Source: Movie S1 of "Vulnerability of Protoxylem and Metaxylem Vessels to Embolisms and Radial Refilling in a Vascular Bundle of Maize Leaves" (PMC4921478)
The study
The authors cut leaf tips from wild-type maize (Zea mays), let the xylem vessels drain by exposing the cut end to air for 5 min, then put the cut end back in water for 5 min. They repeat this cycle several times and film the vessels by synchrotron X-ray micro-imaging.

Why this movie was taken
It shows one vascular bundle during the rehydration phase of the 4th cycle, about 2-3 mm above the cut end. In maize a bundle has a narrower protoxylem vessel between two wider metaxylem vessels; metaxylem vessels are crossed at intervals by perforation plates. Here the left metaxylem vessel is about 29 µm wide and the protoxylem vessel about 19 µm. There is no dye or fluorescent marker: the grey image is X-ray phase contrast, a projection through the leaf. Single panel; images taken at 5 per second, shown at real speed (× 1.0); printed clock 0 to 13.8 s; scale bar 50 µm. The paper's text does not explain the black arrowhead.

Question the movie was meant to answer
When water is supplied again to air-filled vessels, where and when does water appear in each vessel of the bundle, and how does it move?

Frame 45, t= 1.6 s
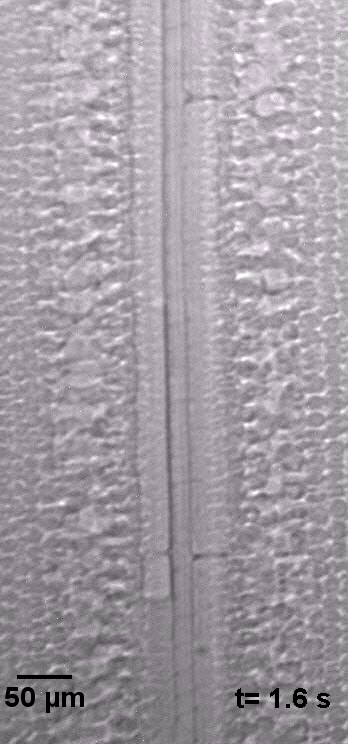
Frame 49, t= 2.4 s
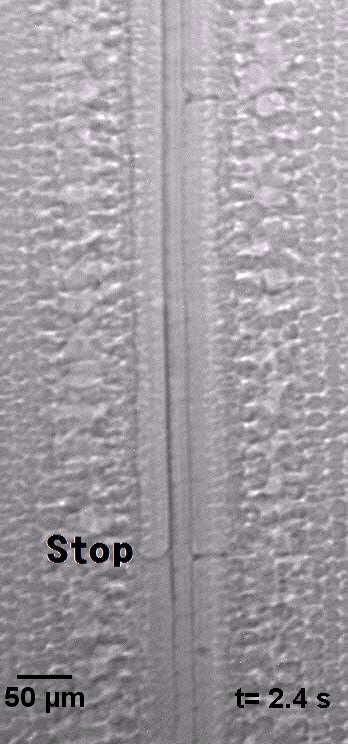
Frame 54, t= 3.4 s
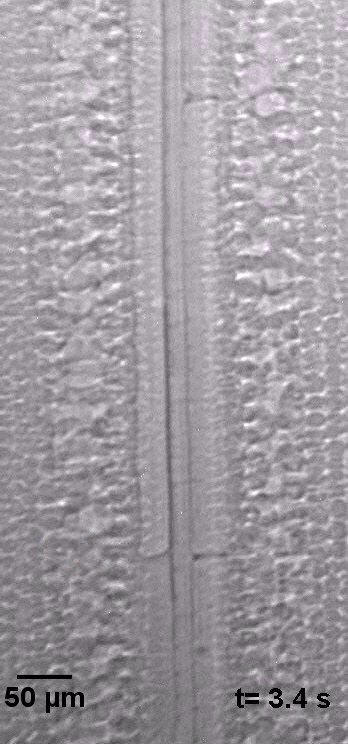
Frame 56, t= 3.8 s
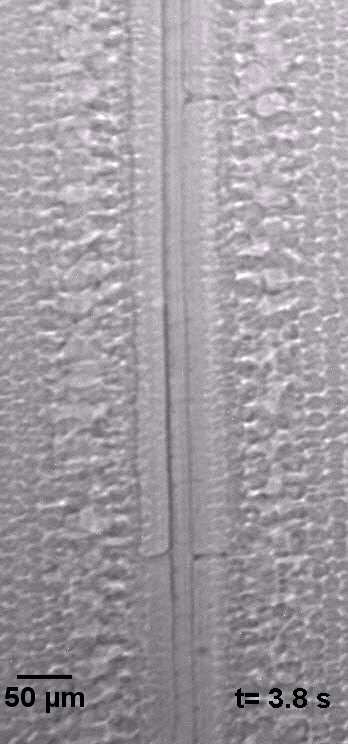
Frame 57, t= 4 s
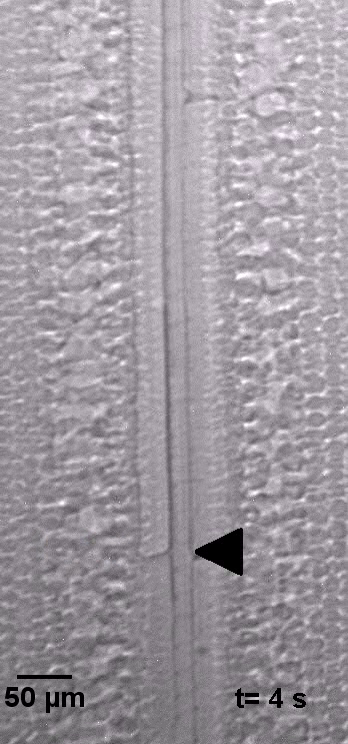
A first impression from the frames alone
Combined water gain of the two vessels stays near 20 pL/s before, during and after the arrest. From the measured front positions and stated widths (29 and 19 µm, circular lumens assumed): before the plate the metaxylem alone gains about 80 µm in 2.4 s, near 22 pL/s. From 2.4 to 5.0 s the protoxylem gains about 41 pL and the metaxylem burst about 26 pL, together near 26 pL/s. From 5.0 to 13.8 s the metaxylem gains about 155 µm (12 pL/s) and the protoxylem about 220 µm (7 pL/s), together near 19 pL/s. The notes left the halved metaxylem speed beyond the plate unexplained; sharing one upstream-limited supply with the protoxylem would explain it. It would also favour the metaxylem's own water, or a common path below, as the protoxylem's source. During 2.4-4.0 s little gain is visible, so about 35 pL would have to be stored or paused. Over shorter windows the sum varies from roughly 10 to 40 pL/s, so only the long averages match and coincidence is possible.

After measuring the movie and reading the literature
Two vessels' combined filling rate is not constant
In one rehydrating maize leaf bundle the combined filling rate of two neighbouring water vessels looks steady only when averaged over chosen windows: it falls almost to zero during the arrest, and afterwards the two vessels tend to speed up together rather than trade water.

Two tests could not be run: nothing in the images shows whether frames are evenly timed, and no movie images where protoxylem water comes from. All claims below are for one bundle and one arrest.

When water returns to an air-filled maize bundle, do neighbouring vessels divide one fixed inflow? The first reader thought so because the summed filling rate of metaxylem and protoxylem averaged near 20 pL/s before, during and after the metaxylem's halt at a perforation plate. All three averages reproduce: 21.5, 26.5 and 18.5 pL/s. The steadiness does not. During the halt the visible total is 1.1 pL/s, then two single-frame bursts reach 135 and 151 pL/s; averaging stall and bursts gives the middle value. Nor is the summed volume straighter than the metaxylem alone, the reader's own test.

Dividing a constant inflow requires one vessel to slow when the other quickens. Over 43 frame steps after 5 s they speed up together (r = 0.73), and still do after any 8-frame pattern is removed (0.59-0.71). A surrogate with a truly constant total, plus tracking noise, gives r = -0.93. So a constant shared inflow at this time scale is contradicted; a fluctuating shared one is not.

The 'halved' metaxylem speed that sharing was meant to explain depends on the window: over 1.6 s windows it is about a one-third drop, with effectively one window before the plate. Against my reading, mean sums in those windows are similar before and after (17-18 and 19-21 pL/s), though single windows after the plate range over 14-27.

In Movie S2, the only other movie that can test it, the metaxylem resumes at 4.0, 2.9 and 4.0 px/frame after three stops, and protoxylem gain in the stop measured is far too small to compensate. Fig. 4B agrees by eye.

The source paper plots both volumes for this movie (Fig. 3B) and already proposes metaxylem-to-protoxylem supply. Stall then burst at a porous plate is known under steady inflow (PMC6331423), so storage plus a shared supply remains possible, at about 20%.

What is left as unreported is the synchrony of the two fronts. I first read it as a 1.6 s rhythm, but after correction over candidate periods the evidence is weak (p = 0.039 for the metaxylem over the whole movie, 0.40 after 5 s, 0.084 for the protoxylem). Pressure fluctuation in the setup, hydraulic coupling, or uneven frame timing could each produce it. Short-window rates from this movie should be used with care.

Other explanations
(a) One upstream-limited supply shared by both vessels, with compliant storage during the arrest (about 20%). For: similar long means; stall then burst is what storage gives under imposed steady inflow in a microchannel (PMC6331423). Against: positive covariance; about 35 pL of unseen storage; in Movie S2 three bursts (about 150, 120, 150 px) do not scale with stops of about 54, 76 and 100 frames. A fluctuating shared inflow would itself give positive covariance, so only a constant shared inflow is contradicted.
(b) Separate protoxylem source such as parenchyma: not separable from metaxylem water here; compatible with the main explanation.
(c) Ordinary slowing beyond a plate. In Movie S2 1 of 3 post-plate segments is slower (2.9 vs 4.0 px/frame); weak.
(d) Uneven frame timing or skipped frames as the cause of synchronous steps: open. For: steps are shared. Against: the corrected rhythm is weak, frame 79 and 95 jumps fall off the nominal phase, speeds rise and decay around some pulses. No independent time marker exists in the images. If real, all pL/s values are biased.

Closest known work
Nearest: PMC4921478 (opened, the source): same vessels, both volumes plotted, one vessel proposed to supply the other; left over is only the summed rate, which is not conserved, and the frame-scale synchrony. PMC6331423 (opened in passages): stop and acceleration at a mesh under imposed flow, pressure rising in the stop; one channel, no neighbour. PMC4263702 (opened in passages): same beamline and camera; refilling speeds vary widely, plate stops take a mean 28.9% of refilling time; no two-vessel budget. PMC4861012 and PMC3633935 (not opened, abstracts only): maize leaf embolism; review of embolism repair. No conserved combined refilling rate appeared in 8 searches.

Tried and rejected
A strict 8-frame rhythm: suggestive at first, not robust after correction over periods. In Movie S2 no such rhythm in 3 of 3 segments (p = 0.26-0.96); a tripled-step positive control was detected in 1 of 3 (p = 0.004; the other two 0.059 and 0.071), so the absence is only firm in the first segment. Movie S3: none found, but noisy tracking and no control. Tissue drift: about 0.15 px, too small. Grey-level or frame-difference signs of missing frames: no consistent signature; frame 106 was excluded from the rhythm and correlation tests. Two large protoxylem jumps driving the correlation: no. The lower protoxylem meniscus has its largest mean step (0.43 px) at the same phase, but the neighbouring phase is 0.37, so this is weak. Absolute pL/s for Movie S2 not attempted: its two image axes appear to be scaled differently.

